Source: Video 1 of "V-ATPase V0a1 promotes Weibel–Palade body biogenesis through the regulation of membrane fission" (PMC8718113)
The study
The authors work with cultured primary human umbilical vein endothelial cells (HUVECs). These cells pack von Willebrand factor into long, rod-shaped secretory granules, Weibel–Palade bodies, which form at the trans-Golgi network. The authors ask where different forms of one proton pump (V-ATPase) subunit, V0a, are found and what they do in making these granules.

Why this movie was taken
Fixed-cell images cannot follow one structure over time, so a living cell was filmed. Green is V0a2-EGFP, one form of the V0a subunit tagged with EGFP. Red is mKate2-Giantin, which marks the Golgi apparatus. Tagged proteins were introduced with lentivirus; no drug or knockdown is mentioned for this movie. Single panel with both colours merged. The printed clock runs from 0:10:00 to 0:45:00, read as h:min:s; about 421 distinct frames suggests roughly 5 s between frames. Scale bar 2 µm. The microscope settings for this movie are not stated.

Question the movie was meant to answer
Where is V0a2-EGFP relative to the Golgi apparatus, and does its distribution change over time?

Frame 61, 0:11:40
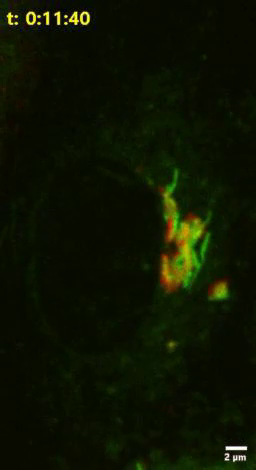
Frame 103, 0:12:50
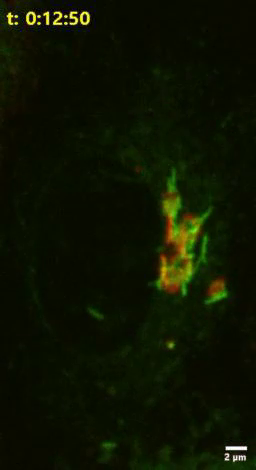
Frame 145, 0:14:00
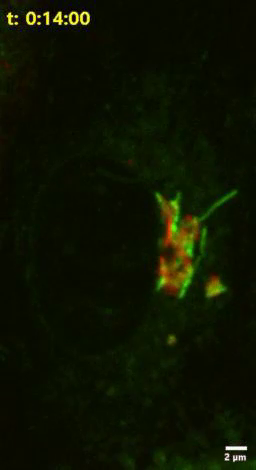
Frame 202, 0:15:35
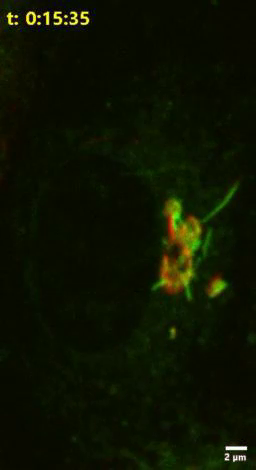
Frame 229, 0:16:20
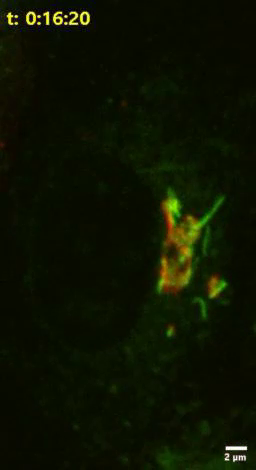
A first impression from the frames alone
Two V0a2 rods fade in place after losing a visible Golgi link, while attached tubules stay bright. Frames: the lateral rod loses its visible strand by about 0:16:20, then dims without travelling and is barely visible by 0:20:35. The outer rod loses its strand by 0:38:15, then nearly fades away along an almost unchanged line by 0:45:00. The outer tubule in the first case and the nuclear-corner tubule in the second stay bright over most of the same period. Uniform bleaching should dim attached and free membrane alike, so it fits poorly. Inference: V0a2 may be removed or diluted after detachment, for example by maturation, which could explain why few V0a2 rods lie far from the Golgi. Slow tilt or focal loss of each rod is a serious alternative.

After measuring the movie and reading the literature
Detached granule gradually loses its Golgi pump signal
In one cell, a rod-shaped granule faded over about six minutes, without visibly blurring or shrinking, after its last visible link to the Golgi was lost; the paper already reports this loss but calls it immediate, and one other free rod did not fade while it was followed.

What cannot be tested comes first. No granule marker, z-stack or second V0a2 movie exists here, so the data show loss of in-plane fluorescence, not loss of protein, and the cell count is one.

A Weibel-Palade body begins as a tubule of the trans-Golgi network. V0a2 is the Golgi form of a proton-pump subunit. Does it leave once the granule is free?

For the outer rod the fade is clear. Amplitude was level near 60 from 0:33 to 0:38. The last strand to the ribbon was gone at 0:38:15. The best-fitting breakpoint is 45 seconds later, and amplitude then fell about 13-fold by 0:44:45, with a time constant of about three minutes. Width hardly changed and all thirds dimmed nearly together, which argues against tilt and, less firmly, against focal loss. In the same frames another free rod did not fall, and Golgi mean green fell about 10%. Bleaching alone is therefore a poor explanation.

Several measurements go against a simple story. The same rod showed gaps from the ribbon several times between 0:33 and 0:37:45 and did not fade, so a gap need not mean fission. It had already halved, unevenly, between 0:26 and 0:33 while mostly attached. The lateral rod also fades in place, but had lost about a third of its 0:13 signal before the strand loss named by the first reader. Of four rods, two fade, one does not while followed, and one is inconclusive; only one fades from about the time of its release. Short rods vanish from view late in the movie, so leaving the plane may well occur.

One detail may bear on mechanism. About a minute after release the outer rod's inner tip swelled and sent out a side tubule. It could be retrieval, or a passing carrier.

The main point is in the paper. The text and Video 1 legend say V0a2 disappears as soon as the bud segregates, and Figure 2C prints this rod. Figure 7 draws V0a2 before and V0a1 after separation. Supplement 1C to Figure 2 adds only a fixed, drug-treated cell. Removal of Golgi proteins from immature granules is known in endocrine cells. What is left is pace in a single rod: minutes, not at once. I score it as in the source paper. The next test is volumetric imaging of V0a2 with a granule marker over many releases.

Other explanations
Slow focal loss (about 20%): for, single plane, the rod shifts late, and short free rods vanish between frames 1120 and 1129, so leaving the plane may well occur here. Against, sigma stayed 2.0-2.4 px through a 3-fold fall, and the fit does report added blur (2.33 to 2.81 px with 1.5 px blur, 3.13 with 2 px). That a sinking line must widen this much is a beam-model inference; no z-stack was available to test it.
Tilt (about 3%): against, the thirds dim nearly in step.
Bleaching without resupply (about 10%): attached tubules can be resupplied, so they do not exclude it. Against, rod A, free in the same field, had a non-negative rate while the outer rod fell (intervals do not overlap); Golgi loss is small. For, the satellite Golgi halved over 35 min, but that is far slower.
pH quenching (about 2% as sole cause): N- and C-terminal tags localise alike, which does not settle which side of the membrane the tag is on; a shift from about pH 6.2 to 5.5 would give about 2-3-fold, not 13-fold (general knowledge, inference).
Display scaling or compression: cannot dim one rod alone.

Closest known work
Nearest: PMC8718113 (opened), the source: same rod, same conclusion. Left as new: only the pace in one rod, one non-fading free rod and an unexplained tip bulb.
PMC3743005 (opened): review; AP-1A on immature granules removes membrane proteins (furin, VAMP4, syntaxin 6) during maturation; other cells and cargo.
PMC12752500 (opened): Tetrahymena mucocysts lose several V-ATPase subunits at maturity, but a1 stays on mature mucocysts; so not the same subunit behaviour.
PMC8717947 (opened): Weibel-Palade review; Golgi connections for 2-4 h, later gain of Rab27a and CD63; passages returned do not mention V0a2 loss.
PMC8891752 (opened): HPS6 delivers ATP6V0D1 to these granules; not V0a2 loss.
PMC12125285, PMC10889665: seen in search only, not opened.

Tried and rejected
A whole-movie detector gave nine linked tracks, several being fragments of the same rods; too few for statistics. The first attempt to follow rod B failed in most frames; the second gave an interval that includes zero. Box integration at the inner tip went negative at the end from uneven background, so the bulb's share of the loss is not claimed. Red on the rod was higher than beside it (13.4 against 8.7), but the two boxes lie at different distances from the Golgi, so it is not interpretable. P-selectin movies cannot test V0a2. My earlier statement that the outer rod was in contact for the five flat minutes was dropped after a check. Fading triggered by detachment in both named rods was rejected: the lateral rod dims too early.

